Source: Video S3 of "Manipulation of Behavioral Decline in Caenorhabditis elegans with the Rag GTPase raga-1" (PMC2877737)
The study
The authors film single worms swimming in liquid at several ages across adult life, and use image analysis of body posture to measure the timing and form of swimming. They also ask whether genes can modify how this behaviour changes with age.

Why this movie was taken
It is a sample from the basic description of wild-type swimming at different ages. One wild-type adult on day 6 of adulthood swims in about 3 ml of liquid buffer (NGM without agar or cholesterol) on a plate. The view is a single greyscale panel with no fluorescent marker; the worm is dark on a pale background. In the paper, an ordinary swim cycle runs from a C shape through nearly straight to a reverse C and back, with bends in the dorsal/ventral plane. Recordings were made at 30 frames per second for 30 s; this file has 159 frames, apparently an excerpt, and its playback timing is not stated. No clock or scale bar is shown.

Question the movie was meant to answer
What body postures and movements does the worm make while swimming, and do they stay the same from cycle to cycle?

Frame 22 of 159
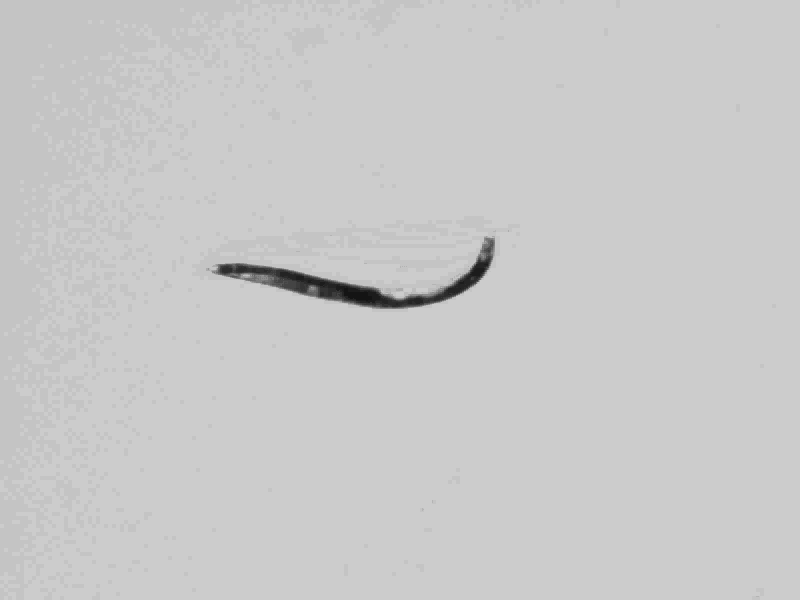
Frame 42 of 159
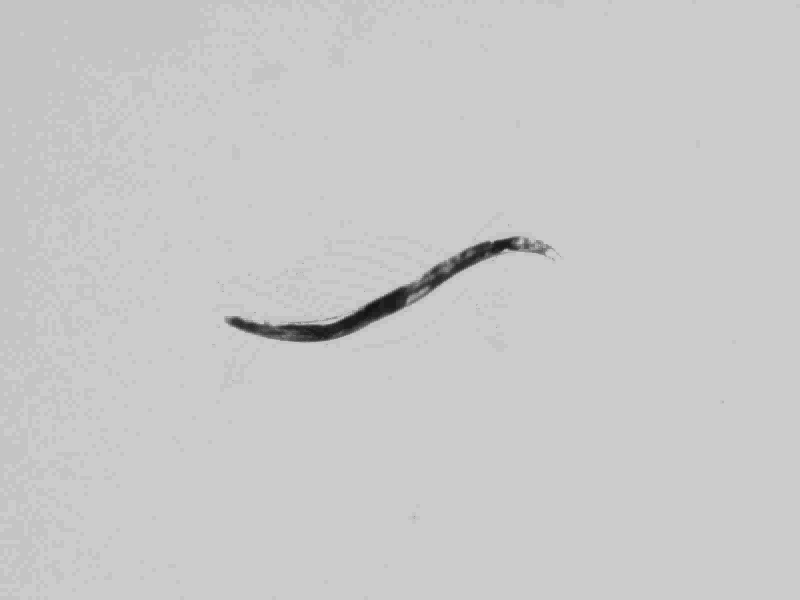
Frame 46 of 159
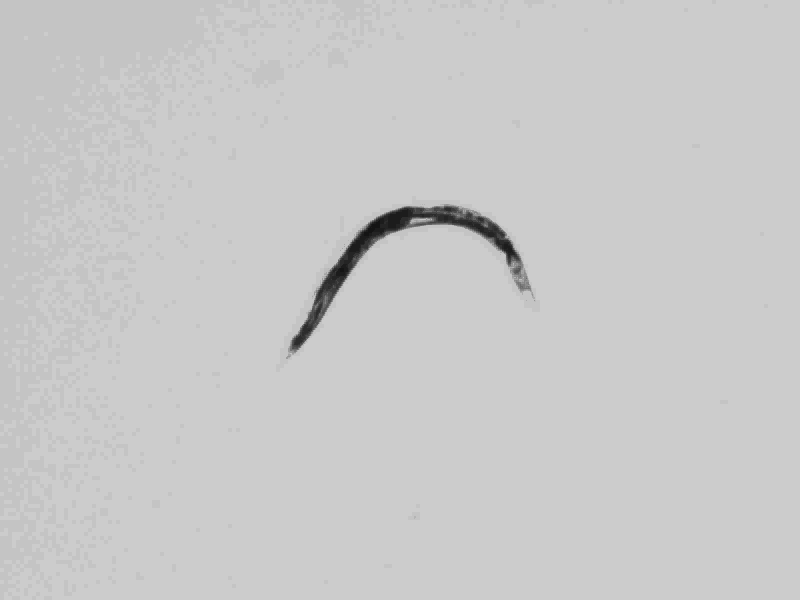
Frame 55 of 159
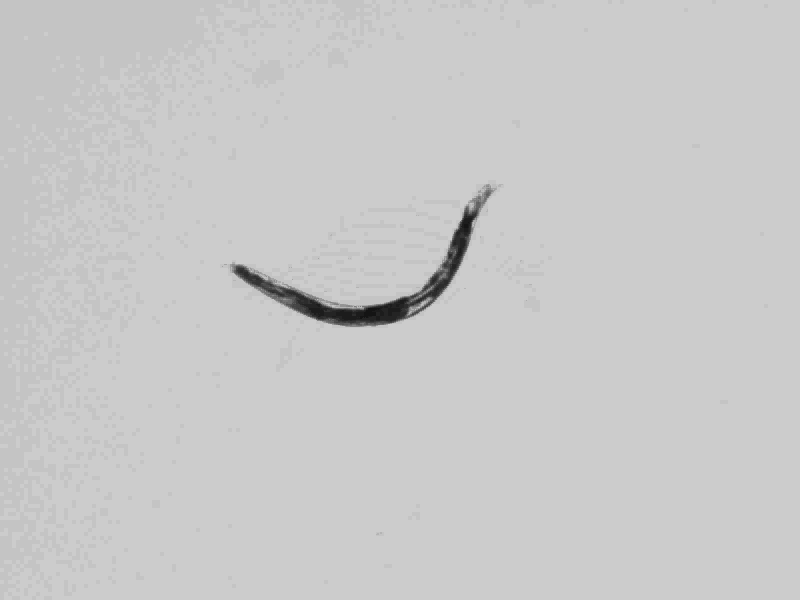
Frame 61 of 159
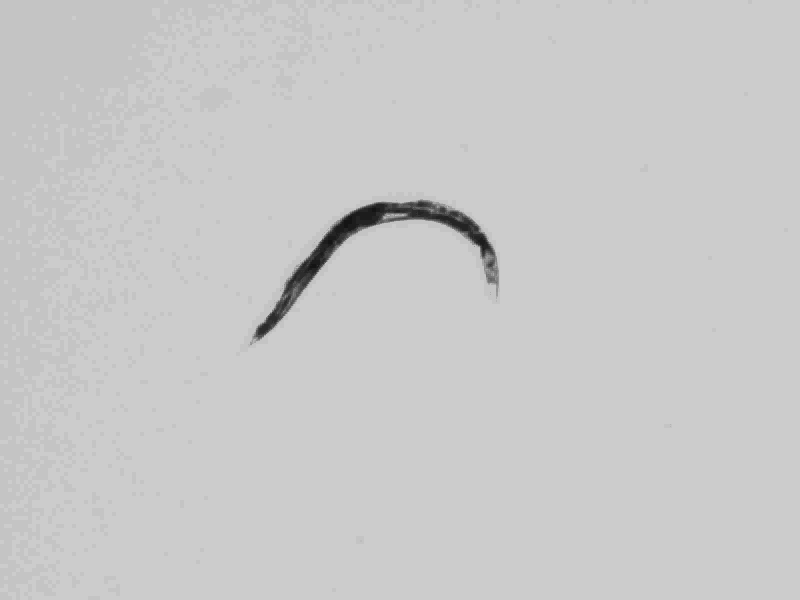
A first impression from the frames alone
The worm probably rolls through a complete turn in one direction, rather than there and back. Seen (with the notes): across each pause, two bends two half-beats apart fall on opposite sides of the view (about frames 9-10 and 24-25, 83 and 97, 134 and 148). In a steady oscillator these should be the same anatomical bend. A bending plane rotating through edge-on would reverse the projected side exactly once, so each pause looks like a true crossing. The gut pattern at the pauses reads face A, opposite face B, then face A. A there-and-back roll that crossed B once would have to cross B again before returning to A, giving a second side reversal on B, and none is seen. A sequence of three single reversals on A, B, A therefore favours one continuous turn, which the summary left open. It takes about 127 frames, roughly 8.6 cycles, close to the three-dimensional rate quoted in the notes. The roll and its single direction are inference; a head circuit that lost exactly one half-beat would also shift the sides, but would not explain the landmark sequence.

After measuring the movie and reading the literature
Swimming worm rolls one full turn, one way
In this one middle-aged worm, all three swimming pauses are moments when the body, rolling around its long axis in one direction, is seen edge-on, so each pause swaps the apparent side of the bends and every second pause shows the same flank.

First, what could not be tested: this is one turn by one worm, seen by one camera. A second rolling worm, depth and handedness are out of reach here.

A swimming worm bends in its dorsal-ventral plane. If the body rolls, a camera above sees the bends shrink, vanish when the plane is edge-on, and return on the other side. The first reader proposed that the three pauses are such moments and that the roll goes one way. For this worm the measurements agree.

At frames 16, 91 and 142 the outline shortens by about a fifth. Across 3 of 3 pauses the bends return half a beat out of step. One steady 14.8-frame rhythm with a sign reversal at each pause explains about 80% of the curvature; without reversals it explains under half.

Straightening the worm shows which flank faces us. The gut pattern at the second pause mirrors the first (correlation -0.94) and the third repeats it (+0.96). The deciding test is the path between. A second landmark component has one sign on the way out and the opposite sign on the way back, in every raw frame tested. A sequence played forward then backward winds zero degrees; the worm winds 361, and about the same in head and tail bands separately. Roll angle from gut texture alone predicts bend size and side (R2 0.84-0.91).

Three results went against a simple picture. Views midway between pauses give only weak mirror evidence. The roll is uneven, faster near pauses. The edge-on head bends are no better timed to the beat than chance, so an active sideways head bend at each flip is not excluded, although depth bends do recur about every half-beat around the pauses.

Five other movies, none a day-6 wild type, show no flank reversal (0 of 5).

The source paper presents this clip as a left/right bend example, 'rolling or head-lifting' before a return to normal, and counts such bends by age. I found no side reversal or full turn reported there. Rolling itself is known: light-field imaging of a swimming wild-type worm gave 8.5 beats per turn, against 8.4 here, and 'conducting' worms flip sides at each left-right bend. What remains new is modest: in the paper's own example, the bends are passages of one continuing roll. Whether its age counts measure roll rate is a hypothesis.

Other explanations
1. There-and-back roll (about 5%). Needs the same landmark states on both legs; the second component has opposite sign on the two legs in 100% of raw frames. Survives only if that component is shading or gut shift, but separate head and tail bands agree.

2. Planar swimming with real half-beat stops (about 1%). Bare sign flips give R2 0.78, but it does not explain alternating flanks, foreshortening or shrinking amplitude.

3. Active left/right head bends, each followed by a flip in the same sense (about 40% as mechanism; compatible with a one-way turn). For: the roll is faster near pauses, stepwise fits beat constant rate, and edge-on head bends are not timed to the running beat better than chance. Against: depth dips are not single events but recur every 6-8 frames, about half a beat, around each pause (f16, 22; f77, 84, 91, 99; f128, 135, 142, 149), as a tilted dorsoventral beat would give. One camera cannot settle it.

4. Tracking or straightening artefact (under 2%). Same pipeline gives no inversion in 5 of 5 other movies, and flank patterns are visible by eye.

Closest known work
Nearest: PMC6040744 (opened). Light-field 3D imaging of a wild-type worm swimming in buffer; the bending plane turns along a rose curve with k = 8.5 +/- 0.3 beats per turn, called a 'rolling frequency'. Same: continuous plane rotation and nearly the same ratio (8.4 here, one turn). Differs: true depth; no ageing, no body landmark, no link to 'left/right bends'.

PMC12593005 (opened): 'conducting' swimmers intersperse left-right bends and appear to flip sides after each (15/15, vulva position), about 30% of day-1 N2. Same: flank flips at each event. Differs: treated as left-right bends; no turn direction found in the text read.

Bilbao et al. 2018 PNAS (roll maneuvers): cited there, not opened; a lead only.
PMC4099128: abstract only, longitudinal flips in lethargus.
PMC3578814, PMC4102393: opened by keyword, nothing on rolling found.

Left as new: landmark evidence in one day-6 worm that successive flips add up to one full turn, and that the source paper's example of 'left/right bends' is this roll.

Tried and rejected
Uncentred landmark PCA was spoiled by a static offset and gave no winding; removing the time mean was chosen after seeing that, so it was checked with unreduced band crossings, separate body halves and a palindrome control. My earlier argument that edge-on head bends fall at beat times failed its test (mean lag 1.7 frames, chance about 1.85) and is withdrawn. Constant-rate rotation is not the best description. Winding alone was rejected as a detector because quiet controls also wind.

